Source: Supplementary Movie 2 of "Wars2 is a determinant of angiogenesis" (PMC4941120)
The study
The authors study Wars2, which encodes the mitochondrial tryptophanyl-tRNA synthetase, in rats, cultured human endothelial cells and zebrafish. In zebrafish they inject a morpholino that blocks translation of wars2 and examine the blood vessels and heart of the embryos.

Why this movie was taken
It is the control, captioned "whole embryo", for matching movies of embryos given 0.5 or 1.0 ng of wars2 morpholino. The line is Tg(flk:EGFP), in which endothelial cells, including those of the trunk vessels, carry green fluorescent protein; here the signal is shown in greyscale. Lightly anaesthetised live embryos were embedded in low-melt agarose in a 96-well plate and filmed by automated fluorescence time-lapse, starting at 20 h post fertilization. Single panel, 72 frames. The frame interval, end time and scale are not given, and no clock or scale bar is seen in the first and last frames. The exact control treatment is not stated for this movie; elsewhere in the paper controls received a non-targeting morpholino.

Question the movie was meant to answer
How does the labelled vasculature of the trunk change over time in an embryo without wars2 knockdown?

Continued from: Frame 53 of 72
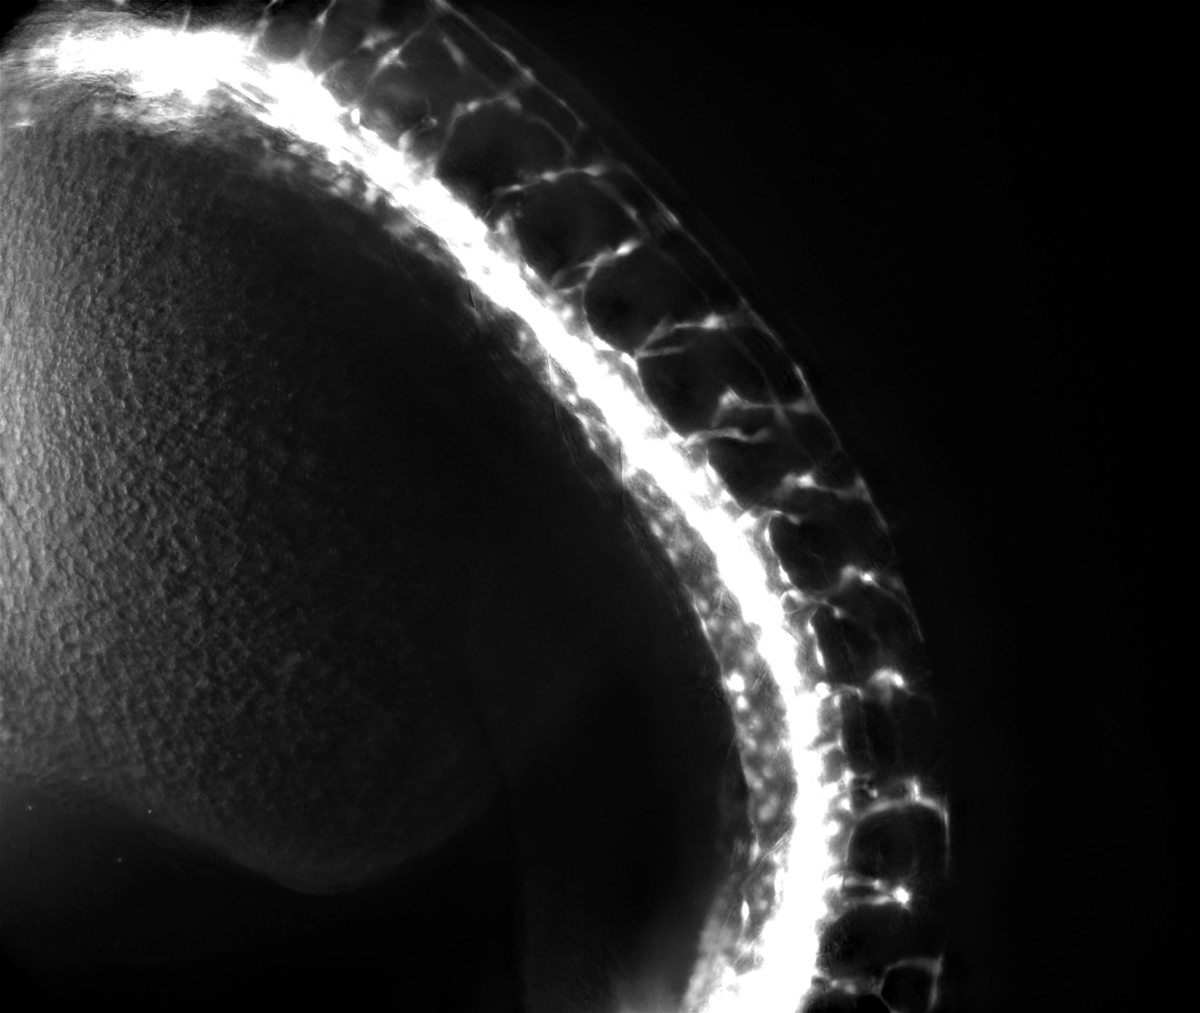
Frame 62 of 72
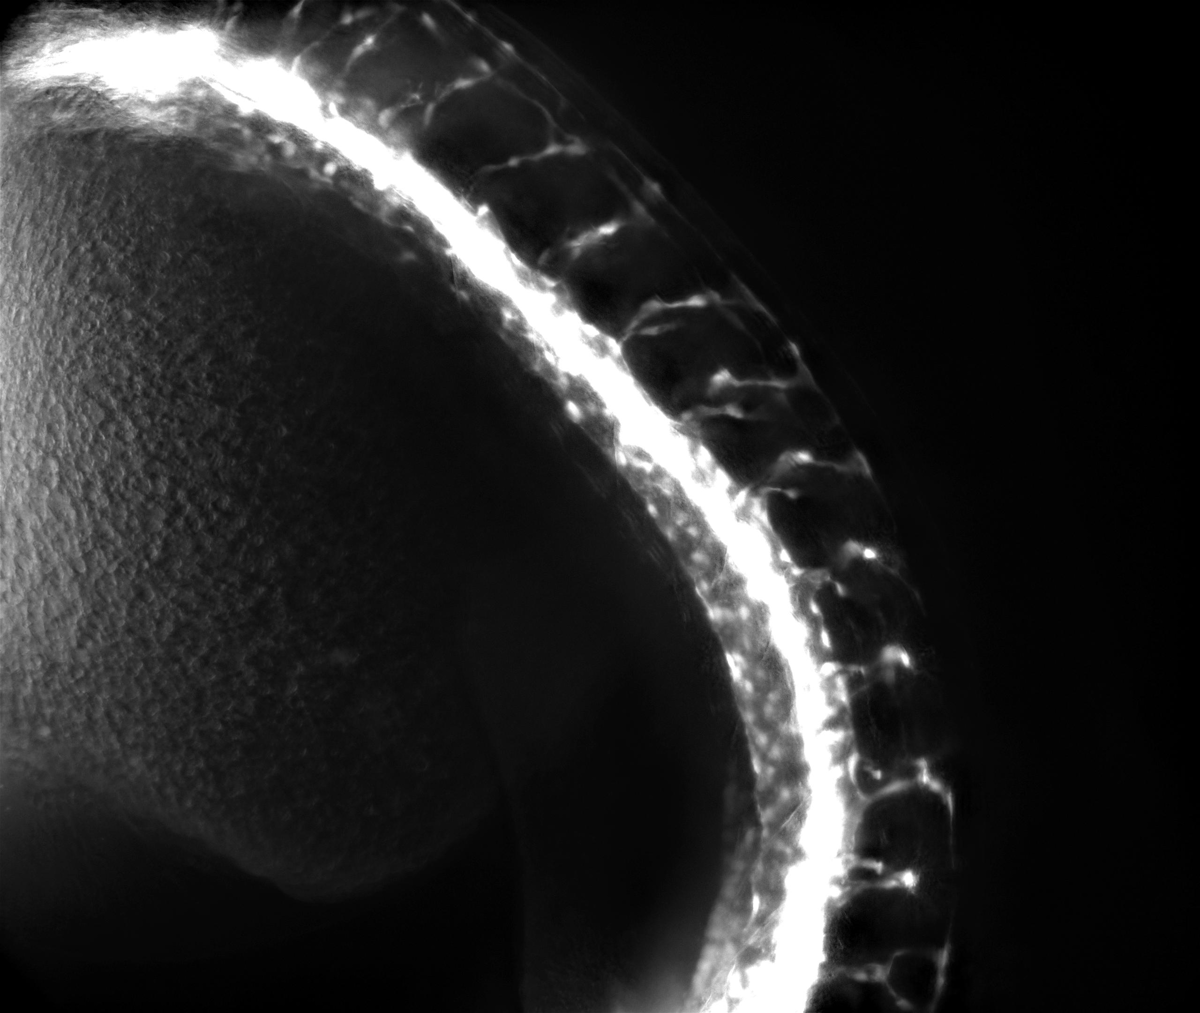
The intersegmental vessels have largely paused, and the embryo now holds its established connections rather than making new ones. Allowing for a small trunk shift, the arch near the tail keeps its tailward arm, and its headward neighbour still ends in a compact, bright tip. That sprout has not restarted, so vessel-to-vessel differences persist in this control embryo and do not by themselves indicate a defect. The tall vessel tailward of these shows a closed ring at its dorsal end, but it has only just slid fully into view, so the ring may not be new.

The blunt mid-trunk strand still ends short of the inner longitudinal strand that took up its leading cell. The gap is therefore lasting rather than a flicker, though a link too thin to see could remain. Fainter stretches along the back and at some stalk bases more likely reflect focus than vessel loss.

The ventral flk:EGFP band remains a mesh of bright, rounded spots and fine strands, and more of it shows headward beneath the cord. This fits a venous plexus still remodelling, probably with cells rearranging, but the shift could simply have exposed it. No circulation is visible.

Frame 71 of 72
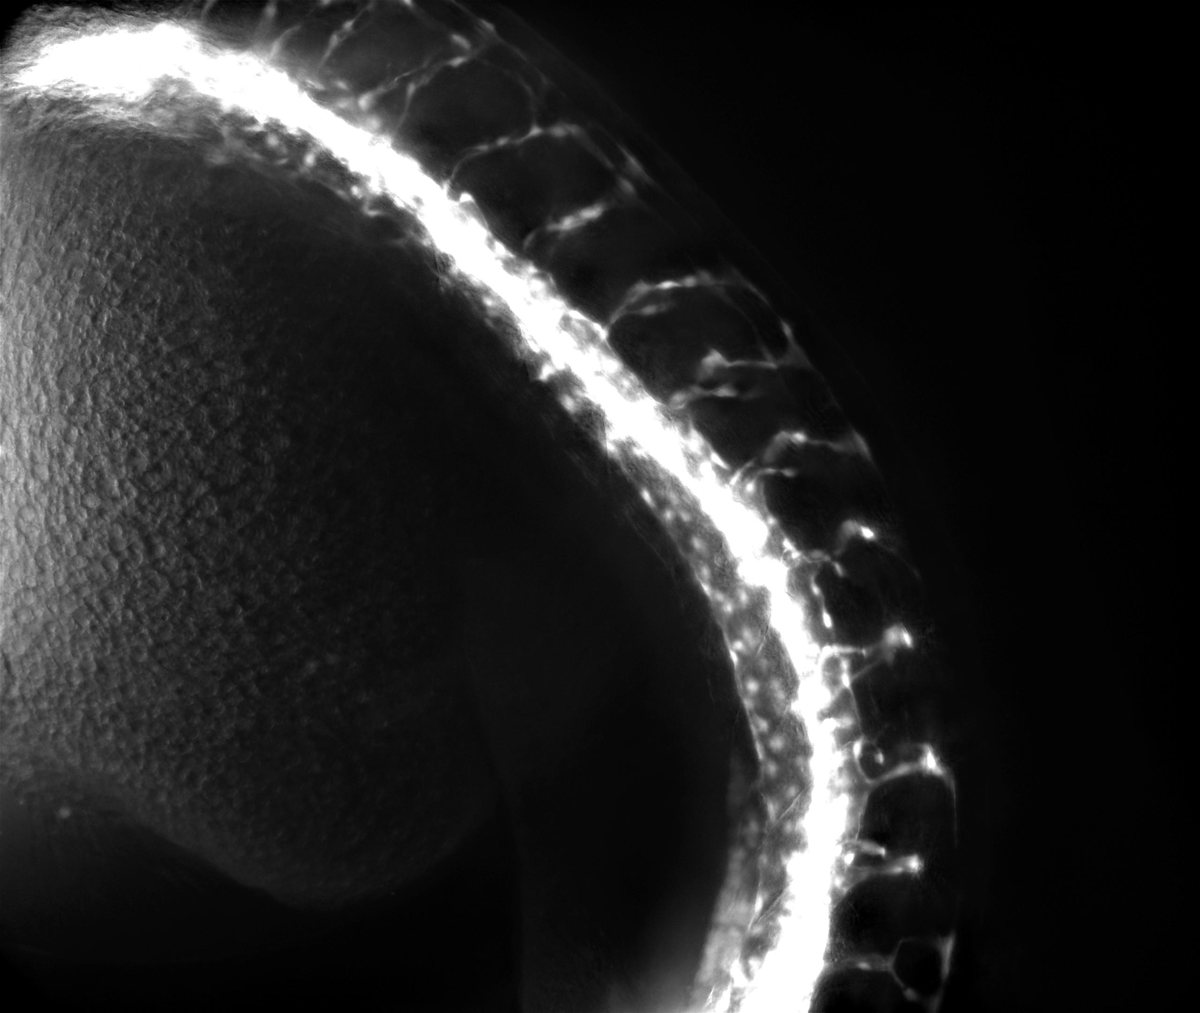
The intersegmental vessels hold the network they have built: no new sprout appears, and the dorsal longitudinal vessel gains no clear bridge. The compact-tipped sprout near the tail has still not restarted, and the arch beside it keeps its tailward arm, which dims toward its end without gaining length. This long hold could mean that the tip cells are stabilising contacts or waiting on dorsal cues. However, the trunk's steady slide during elongation has also slowed, near the tail to about a quarter of its rate around frames 44–53, so a general slowing of the embedded embryo is at least as likely.

Stalk bases that looked faint headward, and on one short sprout toward the tail, are again joined to the cord, supporting the earlier view that they had not been lost. One dorsal stretch between two mid-trunk vessels has instead faded close to background; focus and regression cannot be told apart there. The cord regains a little net-like texture at mid-trunk in the last step, while its headward part stays smooth.

This control therefore nears the movie's end with a linked but patchy dorsal vessel, a dense venous plexus and uneven sprouts toward the tail. Open lumens and blood flow remain unshown.

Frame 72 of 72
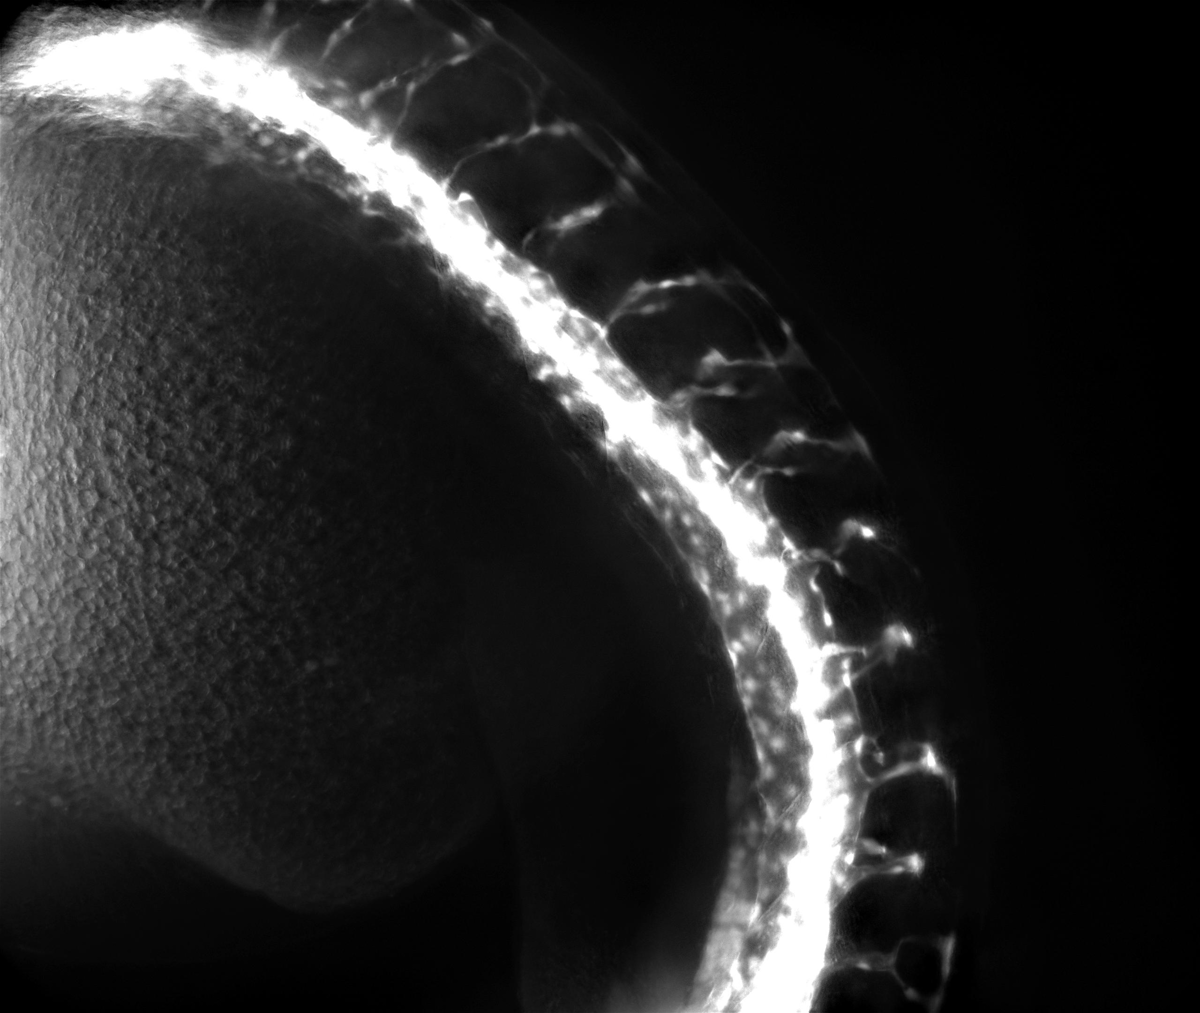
The intersegmental vessels did not visibly change over this last single step. Every tip, kink and dorsal bridge stays in place, including the compact-tipped sprout near the tail and the arch beside it. One frame is too short to tell a true arrest from slow growth.

The axial cord shows slightly more mesh between its bright strands, mainly headward, and the yolk surface looks a little crisper in the same step. A small shift in focus therefore explains this better than endothelial cells rearranging.

The control ends with intersegmental vessels linked along much of the back headward, short unjoined sprouts alternating with taller, arched vessels toward the tail, and a venous plexus probably still assembling below the aorta. Because neighbouring vessels differ this much without wars2 knockdown, morphants are best compared at matched trunk levels and times, across several vessels and embryos. Lumens and perfusion remain untested here, since the reporter marks vessel walls rather than moving blood.

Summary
Endothelial cells first assemble an axial cord, then send sprouts dorsally between somites. In zebrafish generally, Vegf draws tip cells out of the aorta and stalk cells follow. This embryo starts at 20 h post fertilization; later times can be given only as frames.

At frame 1, about seven short sprouts leave the cord. By frame 10, sprouting has spread tailward, and by frame 19 the first T seen whole has formed along the back. Several other vessels stall at a kink, then resume climbing around frames 26–35. Neighbouring tip cells begin linking by frame 26, and a beaded dorsal longitudinal vessel runs along much of the mid-trunk by frame 44. Near the tail, one looped sprout opens, turns along the back by frame 44 and lengthens its arm by frame 53. From frames 62 to 72 the network mostly holds while the trunk's own elongation slows, with some short sprouts still unjoined. Below the cord, sparse strands become a dense band by frame 19, probably the venous plexus, and one bright cell beside it merges with the cord.

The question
Without wars2 knockdown, this embryo's trunk vasculature grows from a cord with short sprouts (frame 1) to longer, regularly spaced intersegmental vessels, the headward ones reaching the back (frame 19), then to vessels linked along much of the back (frame 44). Sprouting runs broadly head to tail, but individual vessels differ, and the dorsal link is still patchy at frames 62–72.

The movie answers the question clearly for the order of sprouting and only partly for maturation. Rates cannot be given without a frame interval or scale, and junctions, lumens and blood flow are not shown. One control embryo cannot by itself establish a wars2 effect.

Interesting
Neighbouring vessels restart independently: near the tail, short, compact-tipped sprouts flank a taller arch through frames 62–72, and a still more tailward vessel had reached the back by frame 40. Local guidance cues or Notch-dependent differences between tip cells could explain this, as could stress from mounting. I am confident of the difference, not the cause. Imaging somite boundaries alongside a Notch reporter in several embryos would test it.

Thin processes reach the back before brighter swellings appear there (frames 26–35, repeated near the tail by frame 53). Cell bodies probably follow pioneering extensions, with moderate confidence. Nuclear and membrane endothelial reporters would separate nuclear migration, cytoplasmic filling and arriving stalk cells.

At mid-trunk, one triangular leading cell thins into the inner longitudinal strand over frames 50–53, leaving its stalk blunt to the end. The dorsal vessel starts as a left-right pair in zebrafish [PMC8977097], so this is probably the opposite flank's tip cell moving onto its own strand and losing its stalk link. A strand of the tail loop also detaches (frames 38–43). I am confident that the visible links are lost, less so that the cells disconnected, since depth is unresolved; a junction marker and full z-stacks would decide.

Near the tail, a thin line edges the cord's dorsal side, apart from its brightest stripe (frames 44–72). It could be the dorsal aortic wall with a lumen beneath. Confidence is low because the cord saturates and focus shifts. Confocal sections and microangiography would test this.

